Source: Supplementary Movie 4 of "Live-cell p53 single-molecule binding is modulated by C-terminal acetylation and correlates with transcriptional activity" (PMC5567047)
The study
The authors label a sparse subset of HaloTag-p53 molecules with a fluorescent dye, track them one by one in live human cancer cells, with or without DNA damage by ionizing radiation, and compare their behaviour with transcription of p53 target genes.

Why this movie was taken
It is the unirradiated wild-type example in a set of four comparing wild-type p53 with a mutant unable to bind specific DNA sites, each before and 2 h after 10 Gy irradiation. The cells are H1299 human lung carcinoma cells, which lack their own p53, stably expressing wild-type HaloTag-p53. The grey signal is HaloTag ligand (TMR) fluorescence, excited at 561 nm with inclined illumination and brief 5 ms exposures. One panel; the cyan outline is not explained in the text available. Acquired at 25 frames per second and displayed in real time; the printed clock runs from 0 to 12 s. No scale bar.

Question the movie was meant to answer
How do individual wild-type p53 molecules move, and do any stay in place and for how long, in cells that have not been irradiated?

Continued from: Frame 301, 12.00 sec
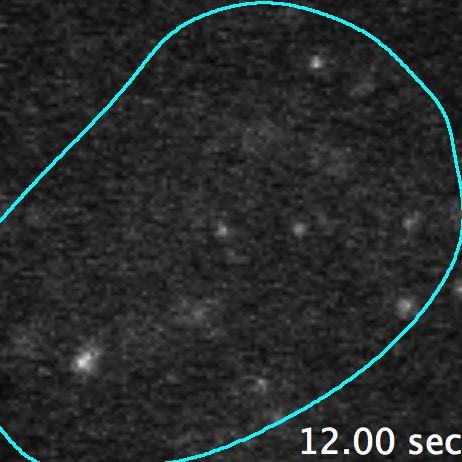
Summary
P53 searches the nucleus by diffusing, touching chromatin briefly and sometimes stopping longer; this cycle is known from other work, where bound p53 is enriched in DNA-dense regions (PMC10575952). In this unirradiated nucleus, sparse TMR-labelled p53 appears as compact spots when bound or slow, and probably as haze when fast or out of focus. Most spots were exchanged within a few frames. From 0.00 to 0.56 s, one molecule near the top edge stayed in place while its neighbours vanished. Several p53 molecules were confined together around 1.28 to 1.60 s; the one near the top edge kept its site, dimming, to about 2.4 s. A left-hand site then held p53 in every frame from 1.80 to 3.96 s, overlapping a dimmer stay toward the right (2.20 to 3.80 s). Stays of about 0.6 to 1.1 s followed, mid-nucleus and on the right, among slow drift and brief pauses. A lower-left site was occupied, with two short gaps, from 9.60 s to the end. The balance of moving and paused p53 shows no clear change, but labelled signal declines: bright compact spots fall from about six or seven per frame at the start to four or five at the end, probably through TMR bleaching.

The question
Partly answered. Most wild-type p53 is mobile or pauses for about 0.1 to 0.3 s: only about a fifth of bright spots have p53 within roughly a spot width half a second later, and about an eighth after 1 s, against about one in twenty expected by chance. Some stays in place longer: about 0.6 s mid-nucleus, with almost no movement (4.92 to 5.52 s), about 0.7 s nearby (3.68 to 4.36 s), about 1.1 s on the right (7.40 to 8.52 s, drifting at first), over 1.1 s near the top edge (from 1.24 s), about 1.6 s for the dimmer p53, 2.2 s on the left, and at least 2.4 s lower left (unfinished). Lasting confinement therefore does not require irradiation. The durations are uncertain because bleaching, blinking, focus loss and neighbour exchange can shorten or join stays. Nor does a long stay prove specific binding: the companion movies of the mutant that cannot bind specific sites also contain spots lasting over 2 s, before and after irradiation. The irradiated wild-type example has clearly more long stays than this one. Each is a single cell, so this is suggestive only.

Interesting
Compact p53 avoids two round regions in the middle of the nucleus throughout the movie, where spots are more than ten times sparser than the nuclear average and the haze is also weaker; a third, smaller region near the upper right is milder. These are probably nucleoli, which p53 would rarely enter, but nothing here labels them (high confidence in the pattern, moderate on identity). The strip between the two central regions is instead rich in p53: the recurring mid-nuclear spots and haze lie there. It may be chromatin squeezed between nucleoli, or simply better focused. A nucleolar marker and a DNA stain would test this.

The lower-left p53 vanishes for about 0.1 s near 9.80 s and for one frame at 10.20 s, each time returning almost exactly in place. Dye blinking on a bound molecule is the simplest reading; rapid rebinding or several molecules sharing a site are alternatives (moderate confidence). Measuring blinking on HaloTag-H2B, then two-colour p53 labelling and tetramerisation mutants, could separate these.

Near the top edge, p53 occupies places within a couple of spot widths of each other for much of 0.76 to 4.96 s. One slow bound molecule, or repeated capture by the same chromatin, could explain it (low confidence). Longer movies with a stable, brighter dye would show whether such places recur.

